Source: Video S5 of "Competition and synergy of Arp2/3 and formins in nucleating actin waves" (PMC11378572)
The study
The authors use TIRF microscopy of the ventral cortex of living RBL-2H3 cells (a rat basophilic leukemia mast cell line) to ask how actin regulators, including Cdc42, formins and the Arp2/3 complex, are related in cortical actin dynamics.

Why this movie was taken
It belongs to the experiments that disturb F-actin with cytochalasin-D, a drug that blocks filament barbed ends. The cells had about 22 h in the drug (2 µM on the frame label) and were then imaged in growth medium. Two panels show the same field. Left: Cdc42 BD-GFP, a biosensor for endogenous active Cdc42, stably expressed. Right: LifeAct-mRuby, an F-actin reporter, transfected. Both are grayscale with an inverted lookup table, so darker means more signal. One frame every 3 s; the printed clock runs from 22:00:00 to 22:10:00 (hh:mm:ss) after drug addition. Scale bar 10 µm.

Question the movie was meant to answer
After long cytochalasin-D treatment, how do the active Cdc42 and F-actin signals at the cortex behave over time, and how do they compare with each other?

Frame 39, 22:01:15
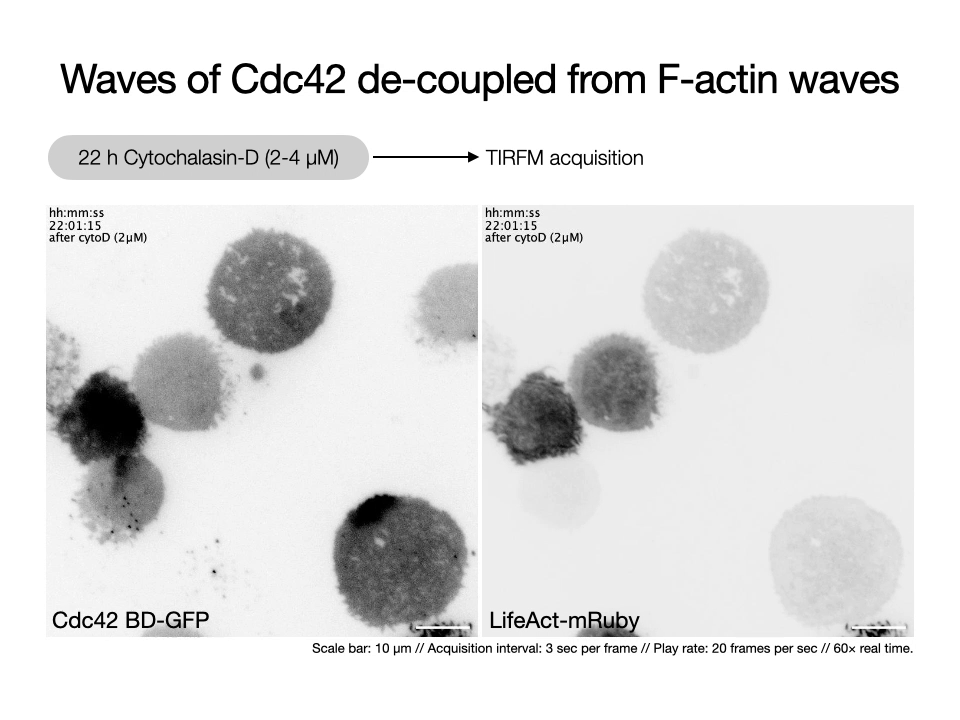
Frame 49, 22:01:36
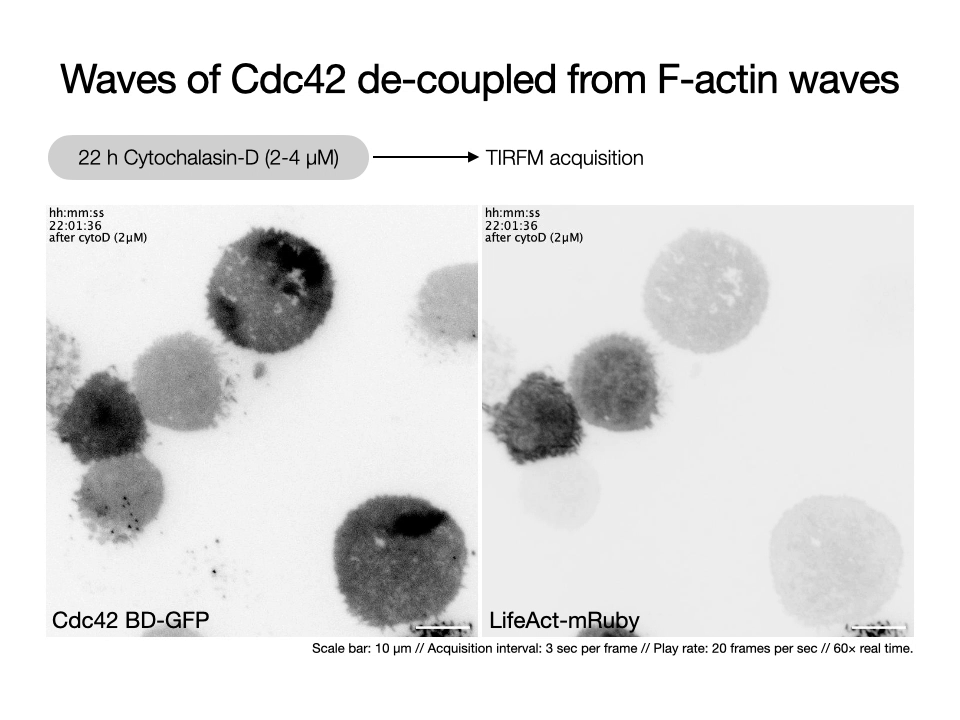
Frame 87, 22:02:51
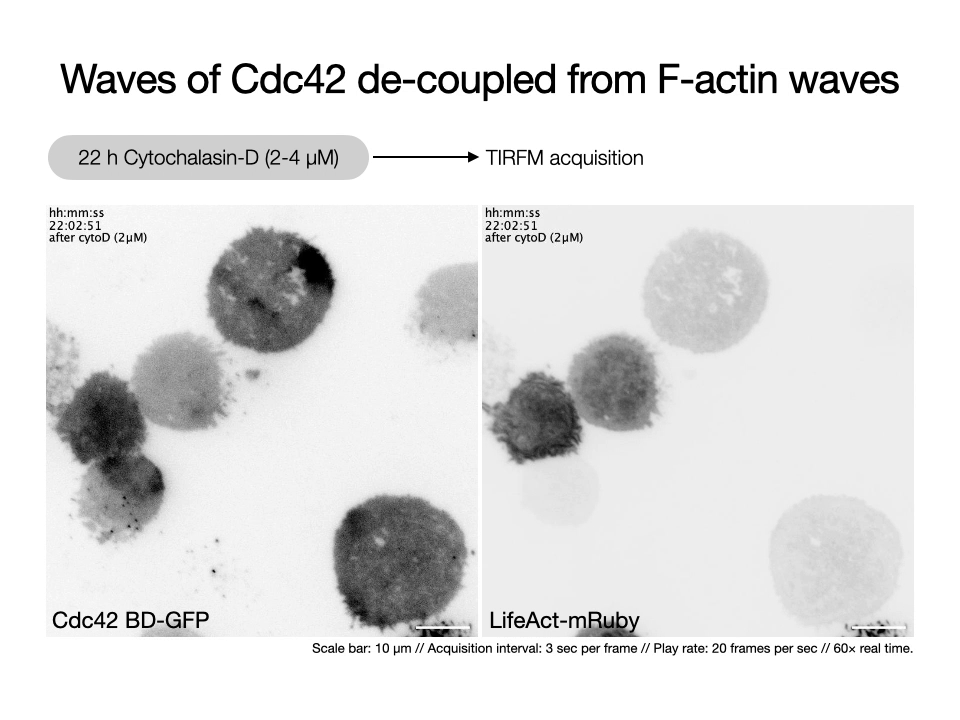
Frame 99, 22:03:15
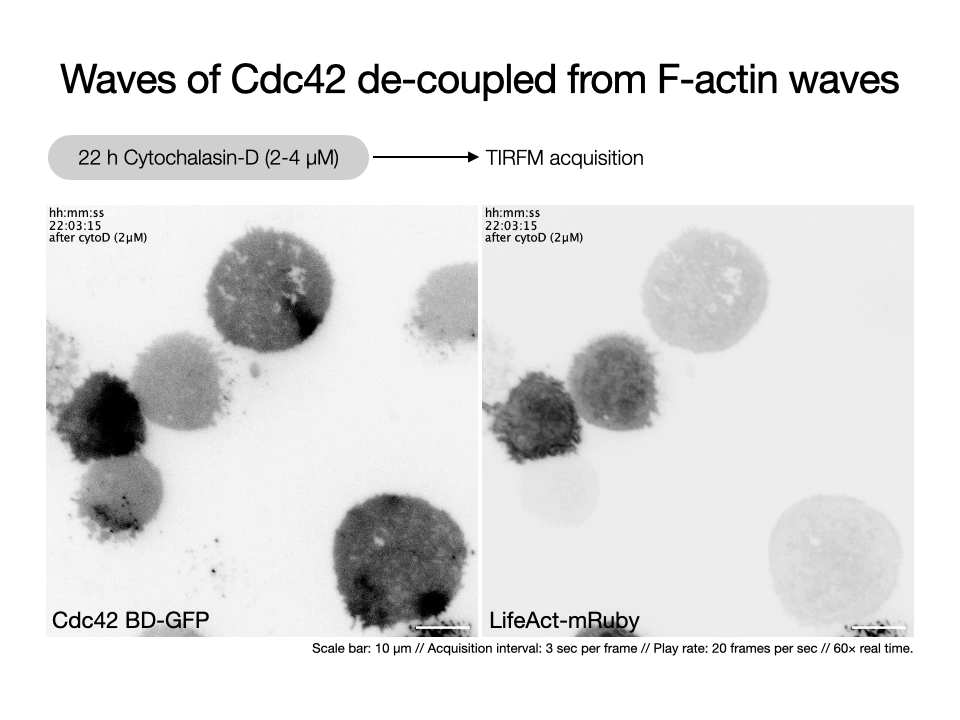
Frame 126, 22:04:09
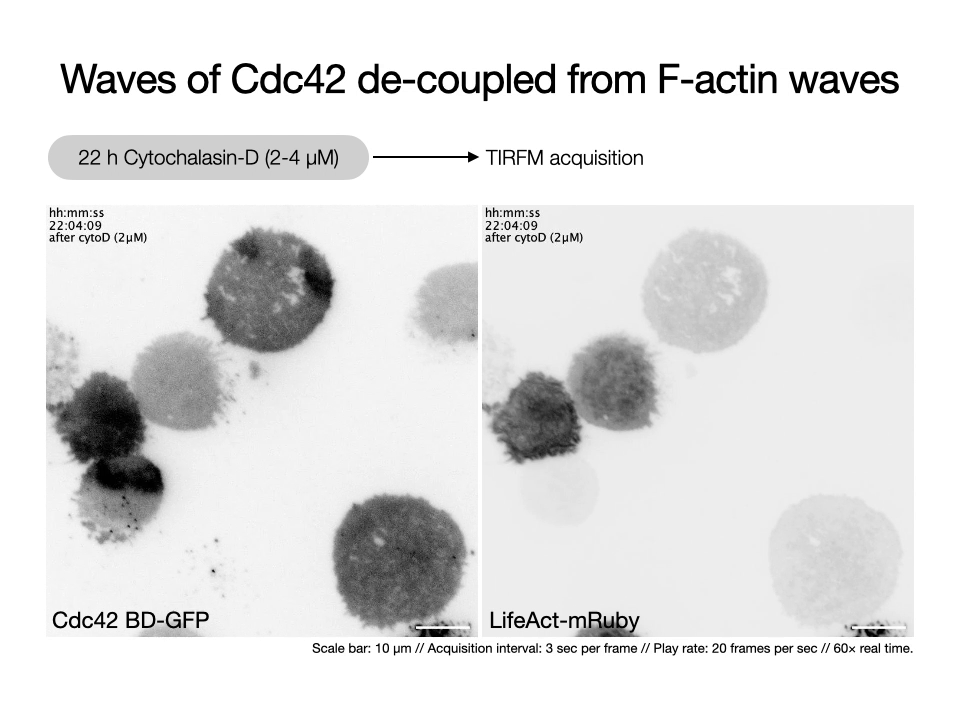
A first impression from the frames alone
One flank fires almost like a clock, about every 50 s, then slows. Seen: this flank carries a Cdc42 patch near 22:00:48, 22:01:36-42, 22:02:33, 22:03:24, 22:04:18 (small) and 22:05:06, so successive intervals are roughly 48-57 s. Later patches appear near 22:06:09, 22:06:51-22:07:09, 22:08:06-18 and 22:09:24, mostly further apart. The opposite (far/top) rim fires near 22:00:15, 22:01:36, 22:02:51, 22:04:09, 22:05:48 and 22:07:21, roughly 70-100 s apart. The earlier summary gave one value of about 70 s for this cell and missed the faster site. Inference: the membrane has a local pacemaker and an opposite side that follows only some cycles, or two weakly coupled oscillators. Slowing could come from drug, phototoxicity or a change of wave pattern. Times are approximate because the sheets are sparsely sampled.

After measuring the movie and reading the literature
One cell edge beats faster, only for minutes
In one drug-treated mast cell, bursts of the signalling protein Cdc42 came about every 54 seconds on one edge and about every 85 seconds at a site across the cell for some five minutes, after which the two rates became similar, for reasons the movie does not show.

Two tests went against the explanations on offer. Phase locking between the flank and the opposite rim appears at only 2 of 12 angles, and my own first idea, a shift to waves running along the rim, fails: chains covering at least 120 degrees are 6 of 14 early and 6 of 15 late. The tests that would matter most, many cells and a clean untreated control, cannot be run on these files.

What is seen is narrower. After a day in cytochalasin-D, the upper cell shows repeated patches of active Cdc42 while LifeAct shows no waves. About every third file frame is a repeat. With those removed, the flank facing the neighbour beats at 39, 102, 156, 207, 255, 312 and 366 s, a mean interval of 54.5 s. The top rim beats at 12, 93, 165, 258 and 354 s, a mean of 85.5 s. Early on, 10 of 12 opposite angles have intervals at least 1.4 times those of the flank; at 40 and 50 degrees the ratio is 1.20 and 1.15. After 335 s all 12 lie between 0.94 and 1.11. Pooled-interval surrogates seldom give so fast and regular a site (0.004 for six sites), but the site was chosen from these same data.

Other parts of the first reading weaken. Several rim sites are as regular as the flank. Six early beats occur at only 4 of 36 angles. The slowing rests on two late intervals (p = 0.15), while the top rim speeds up, which drug drift or light damage would not readily explain.

How general is it? One cell shows it. The treated cell in file 10 does not: 1 of 18 diametric pairs differs by 1.35-fold. The lower large cell is uneven in 10 of 18 pairs over ten minutes, but with only 3-5 events per site. So unequal local rates may be common in such irregular waves, or may be small-number variation.

The paper gives one period per cell. Figure 3B appears by eye to show this cell flipped, with a single trace that I could not match to a site. Figures S3 and S4 show single lines or traces. I found no site comparison in what I read. Nearest to it is the source paper itself, with waves of this reporter without actin waves; pattern and period changes are also known in mitotic RBL cells. What is left is a brief rate difference in one cell, cause untested.

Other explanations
1. Chance plus choosing the fastest site: about 20%. FOR: 6 versus 4 intervals, one cell, site chosen afterwards; file 10 treated cell 1 of 18 pairs. AGAINST: surrogate 0.004 for six sites; ratio at least 1.4 at 10 of 12 opposite angles, though neighbouring angles are not independent.
2. Fixed pacemaker with a partial follower, or two coupled oscillators: about 8%. AGAINST: phase relative to flank cycles is non-uniform at only 2 of 12 opposite angles (90 degrees p = 0.037; 100 degrees p = 0.006, uncorrected; the other ten p = 0.08-0.90). The rate advantage is lost. FOR: those two angles.
3. A shift to rim-running waves causes the convergence: about 5%. AGAINST: the chain test above. FOR: two long late chains; sequence 291-351 s in the kymograph and montage.
4. Drug, light damage or neighbour contact: about 2%. AGAINST: the opposite rim speeds up while the flank does not; the mid neighbour shows sparse, dim events, but its mask was partial.
Duplicate frames: removed, so not the cause.

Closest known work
Nearest: PMC11378572 (source, opened at passages): same cells, drug and reporter, Cdc42 waves without actin waves, one period per cell. What is left as new: a temporary rate difference between two rim sites in one cell.
PMC13281794 (opened at passages): Cdc42 waves in RBL cells change pattern and period across mitosis. Differs: no drug, no unequal sites in the passages read.
PMC8479871 (opened at passages): actin-inhibited Dictyostelium, PIP3 waves guided and pinned at the contact perimeter. Differs: organism, reporter.
PMC11079865 (opened at passages): model in which larger cells form secondary and chaotic waves. Differs: simulation of PIP3.
PMC5762918 (opened at passages): mast-cell waves as gradients in timing of local recruitment. Differs: timing, not unequal rates.
PMC7314552 (not opened, abstract only): pacemakers as faster-oscillating regions in Xenopus extract.

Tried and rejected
Rim-running waves as the cause of convergence (chain test negative). Phase locking (2 of 12 angles). Special regularity of the flank. Steady slowing (p = 0.15). Neighbour as driver (partial mask). Matching the Figure 3B trace (correlation 0.58). File 10 as a replicate. Repeated file frames (removed). Not possible here: a clean untreated control, dorsal membrane, many cells.

